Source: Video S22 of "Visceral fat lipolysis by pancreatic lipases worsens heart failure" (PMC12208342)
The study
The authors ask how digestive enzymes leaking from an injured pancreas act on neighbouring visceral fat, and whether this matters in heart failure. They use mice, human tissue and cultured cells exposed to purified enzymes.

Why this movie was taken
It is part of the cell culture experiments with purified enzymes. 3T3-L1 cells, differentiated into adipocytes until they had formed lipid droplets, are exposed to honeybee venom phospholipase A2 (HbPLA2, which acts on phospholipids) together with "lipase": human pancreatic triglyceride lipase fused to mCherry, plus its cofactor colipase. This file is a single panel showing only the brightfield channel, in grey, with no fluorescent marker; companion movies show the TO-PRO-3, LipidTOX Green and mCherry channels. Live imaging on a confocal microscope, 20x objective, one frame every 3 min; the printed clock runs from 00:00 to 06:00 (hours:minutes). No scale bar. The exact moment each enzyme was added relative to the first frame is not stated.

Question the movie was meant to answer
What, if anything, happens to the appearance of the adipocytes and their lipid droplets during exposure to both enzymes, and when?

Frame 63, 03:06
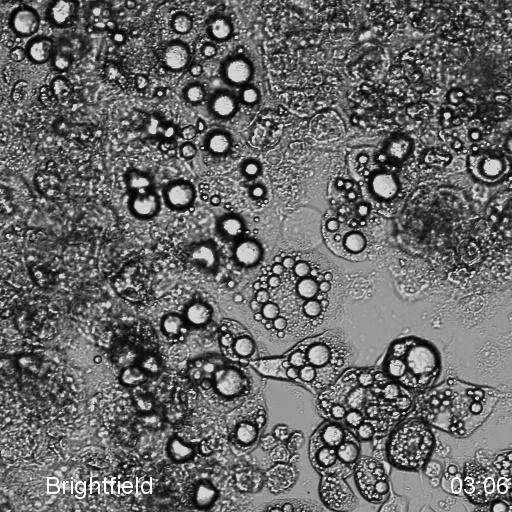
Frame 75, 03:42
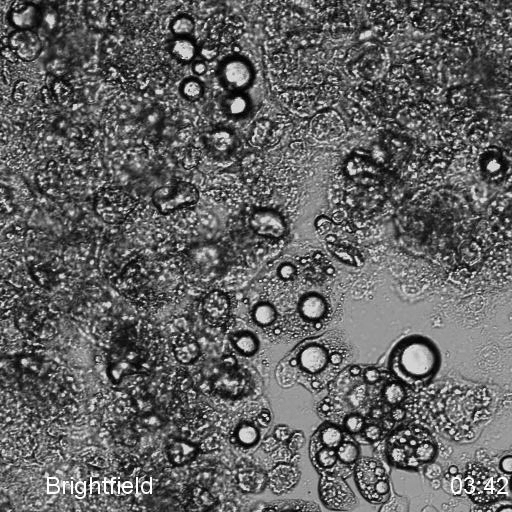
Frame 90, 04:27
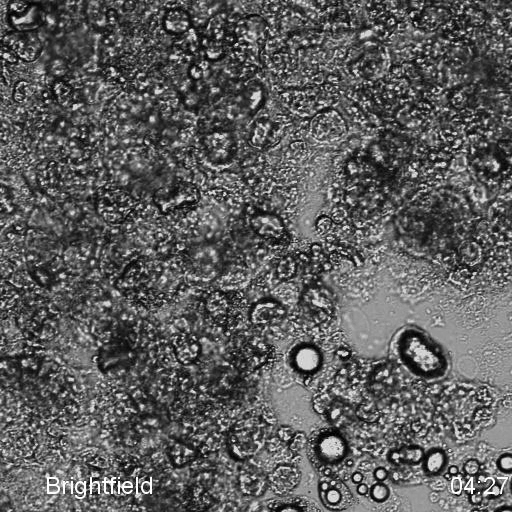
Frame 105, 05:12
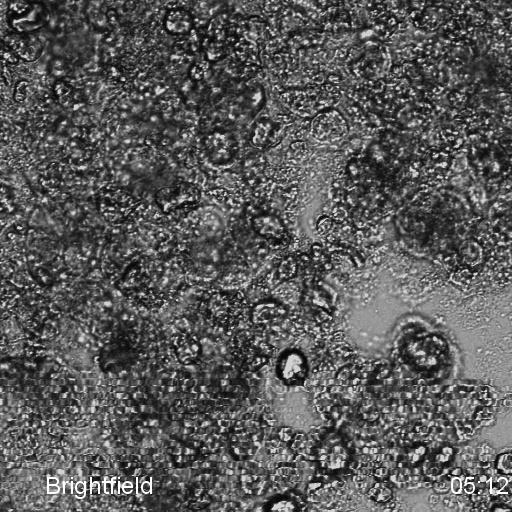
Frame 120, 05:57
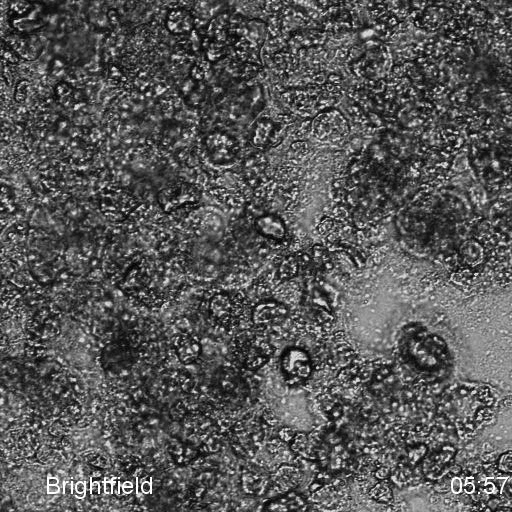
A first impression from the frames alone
A drop under attack moves sideways, away from its growing granular cap. Seen: the drop holds its position until about 04:15. Between about 04:27 and 04:48 it shifts toward the left side of the field by roughly half its own width (by eye), then stays nearly put. The crescent-shaped remnant above it and other debris do not shift with it, so stage drift is unlikely. The move coincides with the granular cap noted from 04:33, which appears mainly on the trailing side. Inference: one-sided release of fatty acids and monoglycerides could create a surface-tension gradient that drives the drop, swelling product could push it, or a residual membrane tether could pull it. The notes describe the cap but not this movement. Enzyme-driven movement of a cell-derived oil drop would be unusual.

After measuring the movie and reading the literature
Digested oil drop slips off its residue
As enzymes digest the fat of a dying fat cell, the remaining oil in one drop shifts about half a drop-width within minutes and leaves a grainy patch behind; seven similar partings were seen in a movie with crude pancreatic extract.

The causal tests are missing, and the one I could make did not support the reader's rule. Across nine hand-picked events, only five moved away from the early granular side (mean cosine -0.18, p=0.23; a check, same verdict). What follows is therefore firm on the event and weak on the mechanism.

Adipocytes here lose their oil to phospholipase A2 plus pancreatic lipase. The reader's drop did move. Between 04:27 and 04:51 it shifted 18.6 px, about half its width, mostly from 04:33 to 04:42. Both edges moved, the bright core kept its area, and the background drifted by under 1 px. A grainy notch appeared first, and the grainy patch stayed where the drop's right side had been. LipidTOX goes with the drop and the patch is dim. The drop was less still beforehand than stated, wandering several px.

The event is not unique. In the independent pancreatic-extract movie I re-viewed every drop that moved 10 px or more in six frames: 7 of 12 distinct drops left a dim granular remnant, and the rest were fusion, rearrangement or unclear. In the main field, this drop and one probable other, of 11 movers, showed it; the others fused, shrank to one side or were too saturated to judge, and some digested drops broke up in place. With orlistat, 0 of 36 tracks moved that far, against 13 of 73 and 11 of 96. Those counts include fusion, and few orlistat cells lysed, so this does not isolate lipase chemistry.

The simplest reading is that lipolysis products form a coherent mass and the unreacted oil is squeezed out or dewets, then rounds up. Swelling, release from a cell remnant, or a surface-tension push are not excluded. The cap did not form on the visibly lipase-richest side, though that display is saturated.

The source text, Fig 7 and Fig S17 show droplet loss, or its absence with inactive lipase, and no such parting. The kind of event is known: a review reproduces Patton and Carey's olive-oil images, in which a product shell broke and undigested lipid was extruded. Only the setting, dying adipocytes, is new. Next: blinded scoring, albumin, polarised light and time-lapse with inactive lipase.

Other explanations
(a) Push by swelling product, or release when the collapsing cell edge or a tether lets go, about 20%. For: the drop ends against the old cell edge and a tail at lower right persists. Against: partings in PPLE go in several directions. Hard to separate from extrusion.
(b) Marangoni push by one-sided product release, about 15%. For: motion opposite the cap in this drop. Against: short move that stops while digestion continues; the across-drop angle test failed. No flow or gradient was measured.
(c) Fusion with neighbours, about 3% for this drop: none merges in frames 90-96. Fusion does explain several other movers.
(d) Stage drift, focus or one-sided loss, <2%: both edges moved, background <1 px.
(e) Movement or cap set by lipase density: not shown. At frames 90-92 mCherry was 46-70 on the cap side, 57-76 on the left and 141-166 above, so the cap was not on the visibly lipase-richest side. The display is saturated and steps at frame 87.

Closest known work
Nearest, PMC8231029 (opened, passages): review reproducing Patton and Carey 1979, a droplet of olive oil during digestion; its Fig 7 legend says a lamellar shell 'was later broken leading to extrusion of the undigested lipids'. Same: a product layer gives way and undigested oil leaves it. Differs: olive oil under simulated physiological digestion, not a droplet of a dying cultured adipocyte. The 1979 paper itself was not read. What is left as new is the setting only.
PMC4977503 (opened, passages): self-propelled deformable oil droplets driven by uneven interface and local membrane peeling. Differs: fatty aldehyde/alcohol in cationic surfactant, sustained motion, no lipase.
PMC12208342 (source, opened): same movies, droplet loss only.
PMC12333417 (not opened; abstract): Marangoni motion of sessile drops, no lipase.

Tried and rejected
Stage drift and one-sided loss rejected for this drop. Cap-angle test run twice with different cap measures: 5 of 9 opposed each time, not significant. In a check the main end-point merged with a neighbour (area 1504), so its 27 px is discarded; in a check event P121 is mis-segmented (area 100). A drop census in the main field gave only 13 tracks, some ending by fusion; it is not a denominator, and several drops, including the large one at (352,425), broke up in place. Re-viewing all >=10 px movers cut the earlier PPLE impression of about eight to 7 distinct events among those, because two tracks were one event; two smaller or untracked partings fall outside this count. Linking cap side to lipase was limited by saturation.

